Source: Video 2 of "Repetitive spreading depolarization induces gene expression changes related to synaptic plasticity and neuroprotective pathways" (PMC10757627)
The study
The authors use repeated stimuli to induce spreading depolarization (SD, a slow wave of strong depolarization in brain tissue) in healthy, urethane-anaesthetised 7-8-week-old female mice, then measure gene expression in the cortex. SD is induced either with KCl through a burr hole or with light.

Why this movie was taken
It is the imaging check for the light method. Mice are Thy1-ChR2-YFP, carrying the light-gated channel ChR2; the SD stimulus is 3 mW for 20 s (sham: 0.4 mW). The skull is exposed under mineral oil, lit with white light and filmed by a CCD camera. This is intrinsic optical imaging, not fluorescence: grey level reports light absorbed and reflected by the tissue. Single greyscale panel, apparently raw rather than normalised. Recordings are stated to last 2.5 min; no clock, scale bar or stimulus mark is visible in the two frames seen. The paper does not identify the bright object at upper left.

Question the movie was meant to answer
Does the brightness of the imaged tissue change during the recording, and if so when, where and how?

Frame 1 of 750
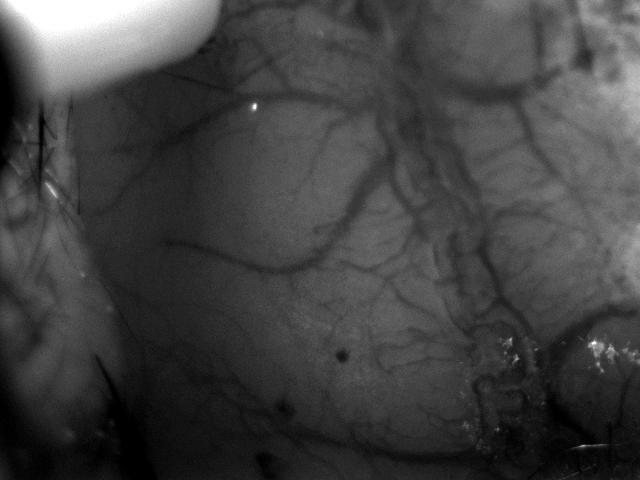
This is the living cortex of an anaesthetised mouse, seen through intact skull made clearer by mineral oil. Haemoglobin absorbs the white light, so blood-filled vessels stand out dark against paler cortex. Large surface vessels, probably mostly veins, converge on a broad band that is probably the midline with its sagittal sinus, leaving one hemisphere widely exposed and part of the other beyond it. Nothing in the view fixes the animal's orientation, so "anterior" here means the end beside the unidentified bright object.

At rest, cortical neurons hold their membrane potential with ATP-driven pumps, astrocytes help clear extracellular potassium and glutamate, and blood flow is matched to demand. In Thy1-ChR2 mice, known from other work to express the channel strongly in layer 5 pyramidal neurons, light opens cation channels and depolarises these cells. If enough potassium and glutamate escape, neighbouring cells depolarise in turn, and a wave typically travels at a few millimetres per minute. Cell swelling changes light scattering, while vessel calibre, blood volume and oxygenation change absorption, so brightness reports the wave indirectly.

Here the vascular tree is sharply outlined and no wavefront stands out, consistent with unperturbed cortex, though one frame cannot prove rest. The darker lateral cortex beside the bright object, possibly the light-delivery hardware, probably reflects uneven illumination and skull curvature, so only change over time will be informative.

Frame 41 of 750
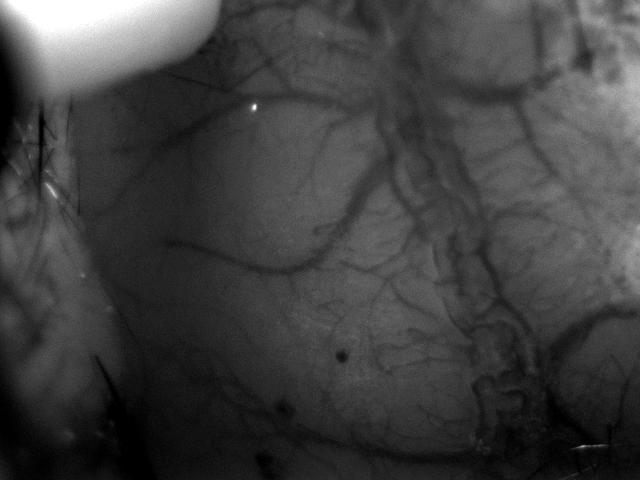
The cortex shows no clear response over this interval. The large surface veins and their fine tributaries keep their course and apparent calibre, and no front of altered brightness advances across either hemisphere, so there is no sign yet of widespread cell swelling or a large shift in blood volume. The tissue dims by a few per cent at most, strongest in the poorly lit lateral cortex, but it does so partly in abrupt steps that the opposite hemisphere shares, so a small change in the lighting is a better explanation than a cortical response.

If the 750 frames span the stated 2.5 min, only about 8 s have passed. At the few millimetres per minute known from other work, a wave would cover well under a millimetre in that time. ChR2 neurons could already be depolarising, if the light is on, while pumps and astrocytes still contain the released potassium; the movie cannot show that.

The bright flecks over the posterior midline and opposite hemisphere vanish abruptly early on without spreading, so they are probably surface glare rather than tissue activity.

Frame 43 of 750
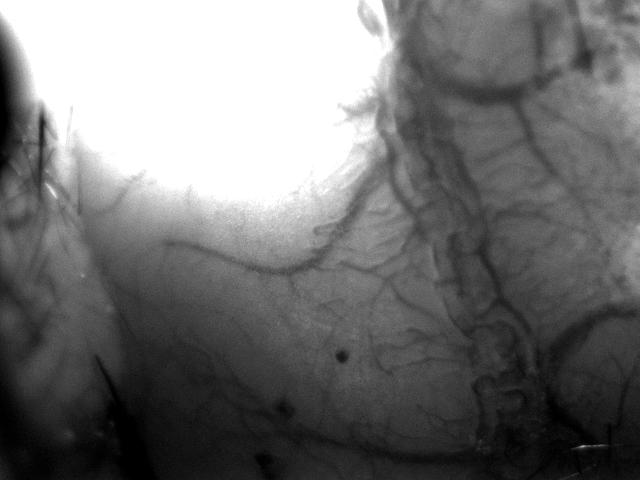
Channelrhodopsin-expressing neurons in the anterior part of the exposed hemisphere are now probably being driven: the stimulus light appears to have come on. Within two frames, about 0.4 s if 750 frames span 2.5 min, the cortex beside the bright object floods to saturation and the glow fades with distance. A depolarization wave could not cover that area so fast, so this is delivered light scattering in skull and brain, not a tissue response. It supports the object being the light guide, and makes my earlier suggestion that neurons might already be depolarising unlikely.

ChR2 opens within milliseconds, admitting mainly sodium with some calcium. The neurons should fire and release potassium and glutamate, but a wave ignites only if enough tissue accumulates these faster than pumps and astrocytes clear them, typically over seconds. The glare hides that tissue. Beyond it, the veins keep their course and apparent calibre, and no separate wavefront is visible.

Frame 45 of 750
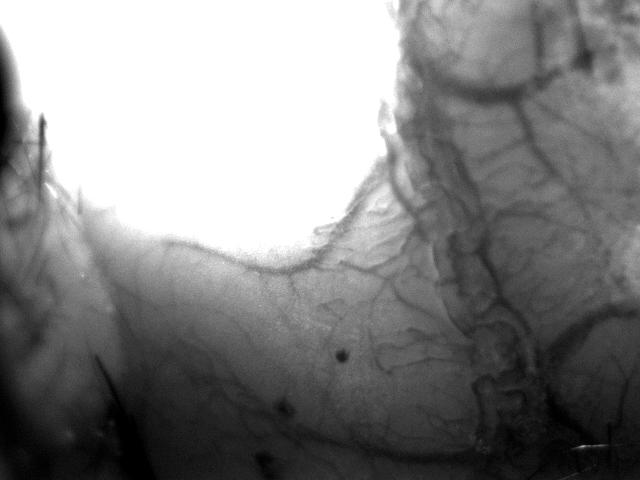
The ChR2-expressing neurons are probably receiving more of the stimulus light. Within about 0.4 s, if the movie spans 2.5 min, the saturated glow expands posteriorly almost to the large transverse vein. The cortex beyond the vein brightens in the same step, with no lag with distance. A spreading depolarization moves at only a few millimetres per minute and would barely advance in that time, so this is the light or the camera's record of it still rising, not a tissue response.

The vein stays dark against the glow because its haemoglobin absorbs light. The opposite hemisphere brightens less, probably because of distance and absorption along the midline sinus, though its anterior part next to the midline catches a good deal of scattered light.

The saturated area need not match the activated tissue: light weakens with distance and depth, so the strongest ChR2 currents are probably close to the source. Potassium may be starting to accumulate there, but the glare hides it. Vessel calibre outside looks unchanged, as expected, since neurovascular responses usually take about a second.

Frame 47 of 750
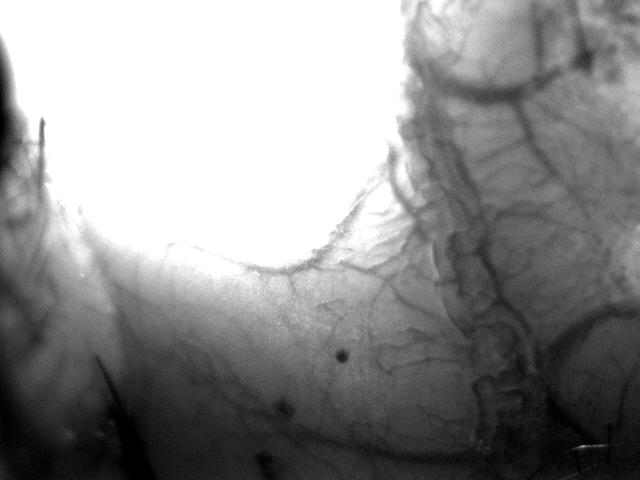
The ChR2-expressing neurons are probably receiving still more light. Cortex around the source brightens again within about 0.4 s (if the movie spans 2.5 min), most clearly laterally and just behind the large transverse vein, while the opposite hemisphere brightens too, mainly in its anterior part beside the midline. Such a fast, widespread change fits rising light output or a small shift of the guide, not a depolarization wave. Intrinsic signals from cell swelling or blood volume are also usually far smaller.

The vein's lateral segment fades to a thin trace, but this is probably scattered light overwhelming its haemoglobin absorption rather than constriction, because the medial segment and distant veins keep their course and apparent calibre.

Stronger light should open more channels until they saturate, adding to sodium entry and potassium release. Whether potassium is outrunning clearance under the glare cannot be seen, and no separate wavefront has emerged.

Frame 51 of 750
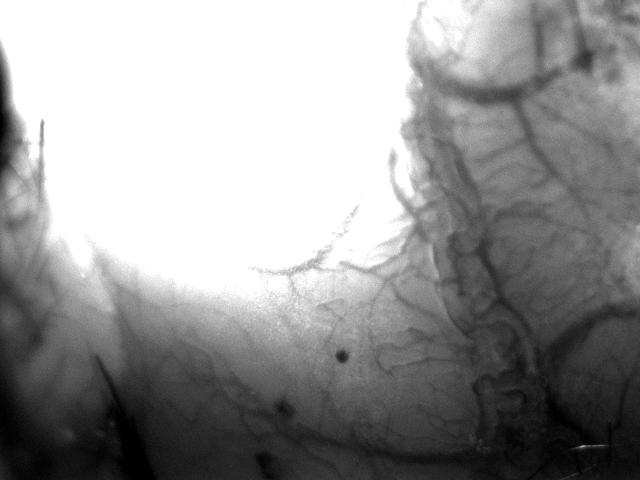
The ChR2-expressing neurons are probably still receiving increasing light, about 1.6 s after onset if the movie spans 2.5 min. The saturated zone spreads further behind the large transverse vein and toward the midline, and the tissue at the lateral edge of the exposure brightens too. That tissue is probably outside the cortex, so its brightening favours scattered light over a depolarization wave. Blue light could also excite the YFP tag, if the camera passes its emission.

The vein's lateral segment is now lost and its medial part thins. This supports glare overwhelming haemoglobin absorption, since veins beyond the glow keep their apparent calibre.

Under sustained light, ChR2 current is known to fall from an early peak to a lower plateau, but that still admits cations and can keep neurons depolarised. Pumps and astrocytes near the source are probably under growing potassium load. A local blood-flow response could be starting there, hidden by saturation; outside it, no vessel dilation or separate wavefront is visible.

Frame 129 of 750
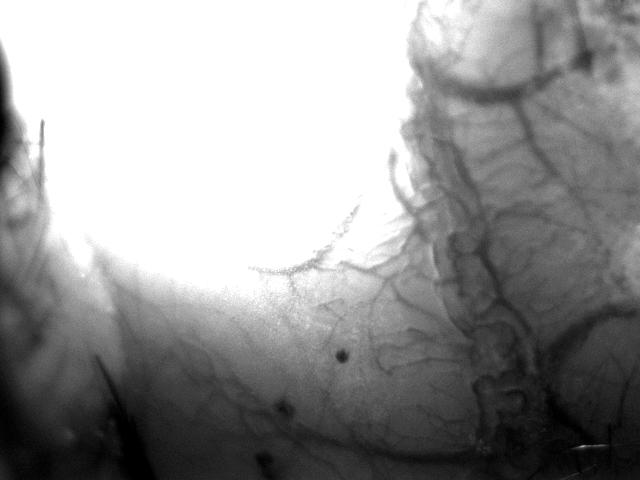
The cortex that borders the glow is probably filling with blood in response to the light. The stimulus is nearly constant over about 16 s (if the movie spans 2.5 min), with an unchanged saturated outline, yet the tissue just behind it dims by about 2.5% some 5 to 6 s after light onset and then returns. The anterior part of the opposite hemisphere, lit by scattered light beside the midline, dims more slowly, by about 5% at about 10 s, and recovers only partly. Because the two places follow different time courses, a drift in light output or YFP bleaching cannot explain both. More haemoglobin from dilated arterioles is the likely absorber, driven by ChR2 neurons or by light itself, which dilates arterioles in mice without opsins [PMC5290324].

Under the glare, sustained cation entry and firing have probably pushed potassium and glutamate release toward the limit of pump and astrocyte clearance, so a depolarization may already have ignited. At typical speeds it would have travelled no more than about 1 to 2 mm and could still lie within the saturated area.

No advancing front is visible in posterior cortex or the opposite hemisphere, which argues against a wave having reached them.

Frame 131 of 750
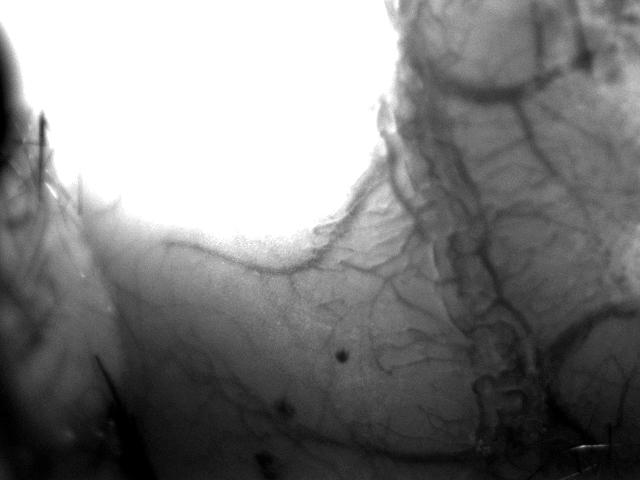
The ChR2-expressing neurons are probably losing part of their light drive as the stimulus starts to switch off. Within about 0.4 s (if the movie spans 2.5 min), the glow shrinks toward the source while posterior cortex, the tissue lateral to the exposure and the anterior part of the opposite hemisphere all dim together. A depolarization wave or vascular response could not darken all these places so fast. The fall comes about 17.6 s after onset, roughly matching the stated 20 s.

The transverse vein reappears along its former course, including the lateral segment, which supports glare rather than constriction having hidden it. Its calibre is still hard to judge beside the remaining glow.

ChR2 closes within tens of milliseconds in darkness, but some light persists here. If a depolarization has already ignited, potassium and glutamate release from neighbouring cells could sustain it without light. No front is visible in the newly uncovered cortex, so any wave probably still lies closer to the source.

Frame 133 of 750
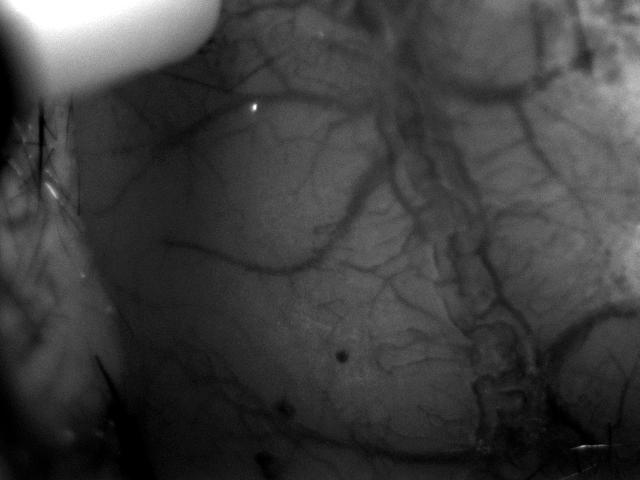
The ChR2-expressing neurons have probably lost their light drive: the glow collapses within about 0.4 s (if the movie spans 2.5 min), about 18 s after onset and close to the stated 20 s. The channels should close within tens of milliseconds. Ordinary firing driven by light should then subside, while pumps and astrocytes clear the released potassium and glutamate. If a spreading depolarization has ignited, however, neighbouring cells can sustain it without light.

The uncovered cortex has changed. Around the lateral part of the anterior vein it is roughly a tenth darker than before the light, and a tree of fine branches there stands out more darkly than it did at rest. Uneven illumination cannot explain a change at the same spot. More blood in dilated arterioles is the likely cause, as a response to neuronal firing or to the light itself; the movie cannot tell these apart from the blood-flow change that runs ahead of a depolarization.

The transverse vein keeps its full course, confirming that glare hid it, and no pale or dark front is yet visible in the cortex behind it.

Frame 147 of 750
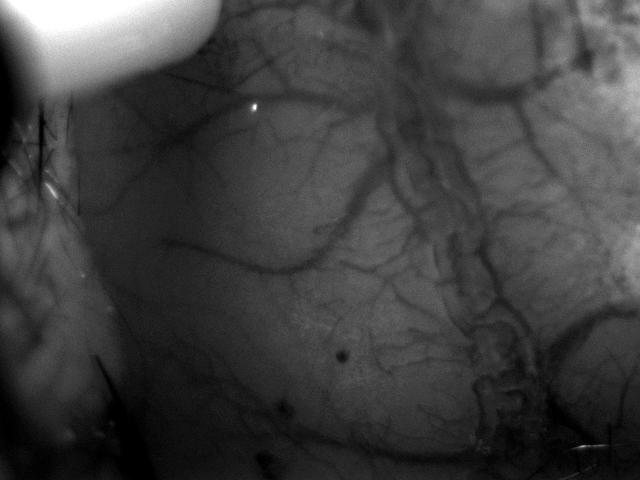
The cortex near the light guide probably still holds extra blood about 3 s after the light went off (if the movie spans 2.5 min). The lateral patch stays close to a tenth darker than before the stimulus, with its dark branches still prominent, and the cortex between the two large veins is about 5% darker. The slow decay fits dilated arterioles better than any remaining ChR2 current, which should be gone.

Ahead of the anterior vein, the cortex medial to the guide has meanwhile turned slightly paler than before the light. This could be the first visible edge of a spreading depolarization emerging from the stimulated zone, since swollen cells scatter more light and constricted arterioles hold less haemoglobin. It is small, and over so short a time a front would move only about 0.1 to 0.2 mm, so the reading is still provisional.

The large veins keep their apparent calibre, and posterior cortex and the opposite hemisphere remain within a few per cent of their earlier brightness.

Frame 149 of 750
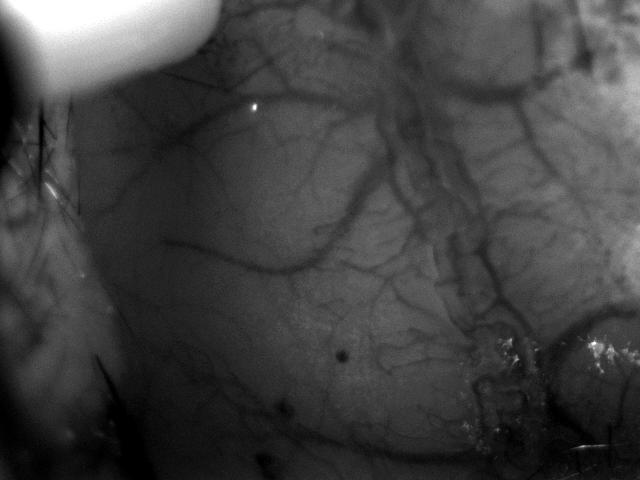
The cortex shows no clear physiological response over this interval of about 0.4 s (if the movie spans 2.5 min). The dark lateral patch and its branches persist, and the large veins keep their course and apparent calibre. A wave moving at a few millimetres per minute would cover only a few hundredths of a millimetre in this time.

The bright flecks return abruptly over the posterior midline and opposite hemisphere, far from the stimulated cortex, with no front linking the two. Poorly lit tissue elsewhere brightens by a few per cent in the same step, so the flecks are probably surface reflections of a lighting component that has switched back to its state at the start. Swelling neurons or changing blood volume would not be expected to act so fast in places so far apart.

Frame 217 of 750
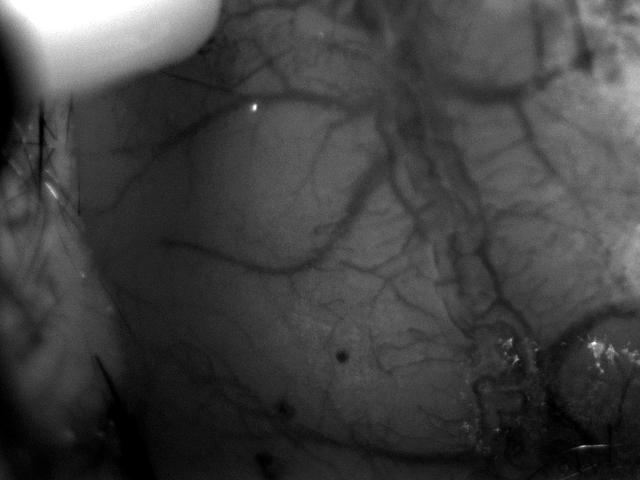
A spreading depolarization is probably now sweeping through the stimulated hemisphere. Over about 14 s (if the movie spans 2.5 min), a curved pale front leaves the region of the anterior vein and moves backward to just short of the lateral transverse vein. Cortex between the veins brightens by about 5% as it passes, ending near its brightness before the light, and the fine branches there lose the extra contrast they had gained. The front is only a few per cent deep, so it is hard to see by eye, but it advances steadily and long after the light has gone, so neighbouring cells must be recruiting one another, probably through potassium and glutamate.

Swollen cells scatter more light, and arterioles constrict: in mice, marked arterial constriction and haemoglobin desaturation accompany the depolarization [PMC3728002]. Either would pale the tissue and thin the branches.

Just ahead of the front, the cortex behind the lateral transverse vein darkens by a few per cent. This fits vessels dilating in advance, since dilation is known to travel faster than the parenchymal signal [PMC3728002]. The opposite hemisphere does not change, so a lamp or focus change cannot explain it.

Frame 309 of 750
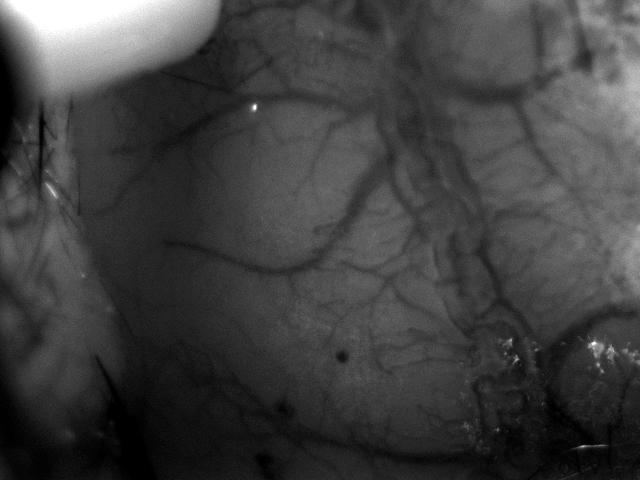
The depolarization front probably crosses the transverse vein and runs on through the cortex behind it. Over about 18 s (if the movie spans 2.5 min), the pale arc moves backward, reaching the transverse vein about halfway through and most of the way to the far posterior vein laterally by the end; it is less advanced near the midline. The cortex just ahead of it darkens first, by about 8 to 11% in the poorly lit far posterior tissue, so each patch dims and then pales as the front arrives.

The first cortex to be invaded now enters the next phase. Ahead of the anterior vein the tissue turns from slightly paler than at rest to about 9% darker, and fine branches just behind that vein regain contrast. Constricted arterioles refilling, less scattering as swollen cells shrink, or more deoxygenated haemoglobin while pumps burn ATP to restore ion gradients could each contribute.

The large veins keep their apparent calibre. The opposite hemisphere shows only a slow drift of about 1%, with no front, as expected for a wave that stays within one hemisphere.

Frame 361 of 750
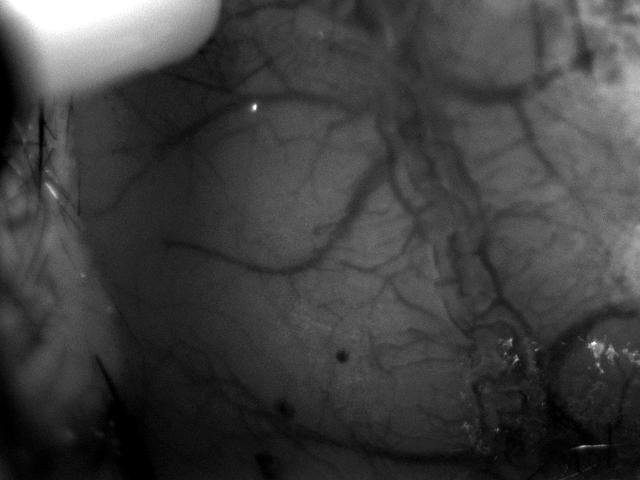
The depolarization front is probably reaching the far posterior cortex. Over about 10 s (if the movie spans 2.5 min), the pale arc crosses the cortex behind the transverse vein and nears the far posterior vein laterally, trailing nearer the midline. As it passes, the branching vessel behind the transverse vein thins and its posterolateral arm almost disappears, while branches nearer the midline stay visible until the front arrives. The extra contrast of these vessels is lost with the paling, as it was earlier between the two large veins.

The front has kept a nearly constant pace since leaving the anterior vein, as a self-regenerating wave should. With no scale bar its speed cannot be given in millimetres, but the typical 3.9 mm/min reported in mice [PMC7393358] would put it about 2.5 mm beyond the anterior vein by now, which is plausible for this stretch.

Behind it, the dark phase deepens to about 15% ahead of the anterior vein and begins between the veins. The opposite hemisphere shows no front, consistent with spreading depolarization usually staying within one hemisphere.

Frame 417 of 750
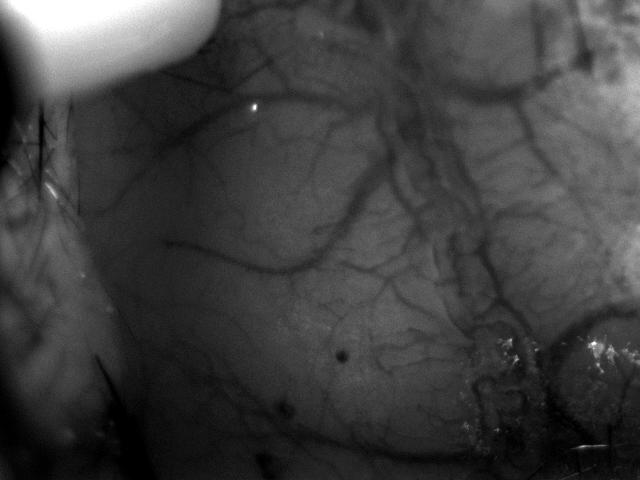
The cortex between the anterior and transverse veins is entering a dark phase in the wake of the depolarization. Over about 11 s (if the movie spans 2.5 min), its medial part falls from about 4% to about 15% darker than before the light, and the darkness extends backward from the anterior cortex toward the transverse vein. Ahead of the anterior vein the dimming has already reached its lowest point, at about 16%, and is starting to ease. The opposite hemisphere stays within about 2%, so a fall in the lamp's output is a poor explanation.

Greater haemoglobin absorption could darken this tissue, through either more blood or less oxygen in it. In wild-type mice, blood volume is reported to fall, rebound and then settle slightly low after the wave [PMC8752088], and pumps consume much oxygen, so rebound and deoxygenation are both plausible; less scattering as swollen cells recover is another candidate.

Behind the transverse vein the cortex is still in its pale phase, and the posterolateral vessels stay faint, while the pale front passes the far posterior cortex. Dark and pale zones therefore follow each other backward in the same order.

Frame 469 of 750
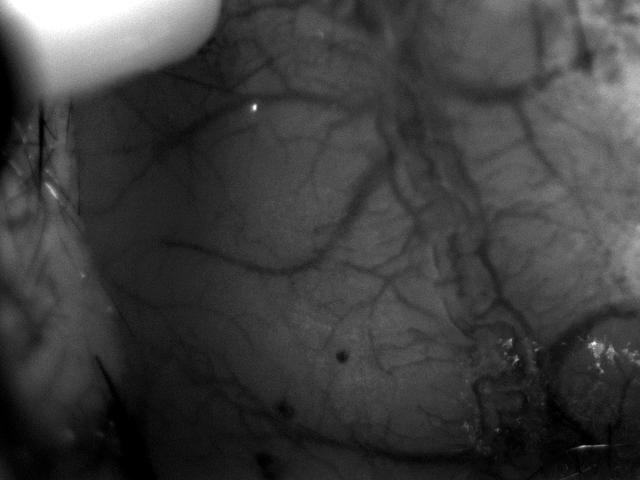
The dark phase now reaches the transverse vein and begins behind it near the midline. Over about 10 s (if the movie spans 2.5 min), the cortex between the two large veins arrives at its darkest, about 17% below its brightness before the light, while the tissue behind the transverse vein turns from its pale peak to about 6% darker medially. Fine vessels there gradually reappear: a thin branch near the midline emerges about halfway through, and the posterolateral arm that had almost vanished can be traced again by the end.

Vessel fading and return, paling and darkening have therefore all come later farther from the light guide, as expected for a propagating depolarization. Pumps are probably restoring ion gradients as swollen cells shrink and scatter less light, or narrowed arterioles are refilling; more deoxygenated blood would also make vessels and tissue darker, so clearer vessels need not mean restored oxygen or flow.

The far posterior cortex is still near its pale plateau, while the most anterior cortex has begun to brighten again. The large veins keep their apparent calibre, and the opposite hemisphere shows no comparable sequence.

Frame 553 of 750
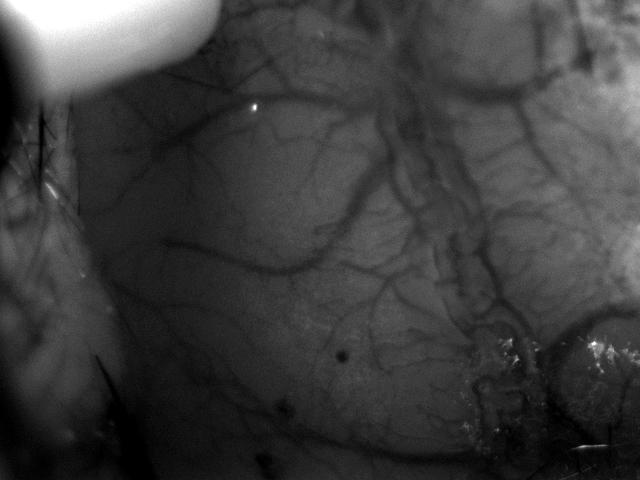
The dark wake of the depolarization now takes over the cortex behind the transverse vein. Over about 17 s (if the movie spans 2.5 min), this tissue falls to about 17% below its brightness before the light, reaching its minimum near the midline, while the lateral and far posterior cortex is still on the way down. The darkening advances backward at about the pace of the earlier pale front and roughly half a minute behind it. The opposite hemisphere stays within about 3%.

The cortex between the two large veins is meanwhile brightening again medially, from about 17% to about 13% below its starting level, so the deepest phase is passing rather than permanent. The posterolateral arm remains traceable, and a short side branch along the medial part of the transverse vein becomes easier to see.

Pumps restoring ion gradients probably still consume oxygen while supply lags, leaving more deoxygenated haemoglobin; returning blood volume and less scattering as cells shrink could also contribute. Large veins become slightly darker against the tissue without a clear change in calibre, which would fit less oxygenated blood draining from it.

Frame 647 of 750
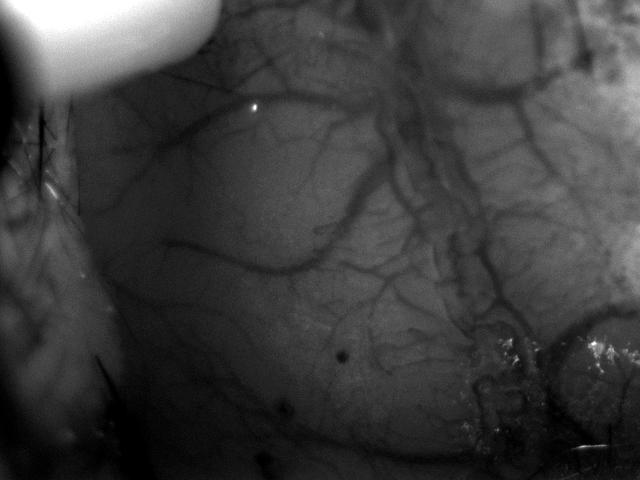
The dark wake reaches its greatest depth in the far posterior and posterolateral cortex, while the rest of the stimulated hemisphere is recovering. Over these 19 s (if the movie spans 2.5 min), the far posterior tissue falls to about 25% below its brightness before the light, and laterally to about 30%, then levels off. Between the two large veins the deficit shrinks from about 13% to about 10%, and just behind the transverse vein from about 17% to about 12%. The minimum has thus travelled the length of the exposed hemisphere in the same order as the pale front.

Partial brightening behind the minimum suggests that oxygen supply is catching up with pump demand, or that blood volume is falling after its rebound. The greater depth laterally may be biological, but this cortex is also the most poorly lit, so amplitudes should not be compared closely.

The short side branch below the transverse vein is clearest early in the interval, then softens. The large veins keep their apparent calibre, the opposite hemisphere shows no matching dimming, and no new front starts at the source, so there is no sign of a second wave.

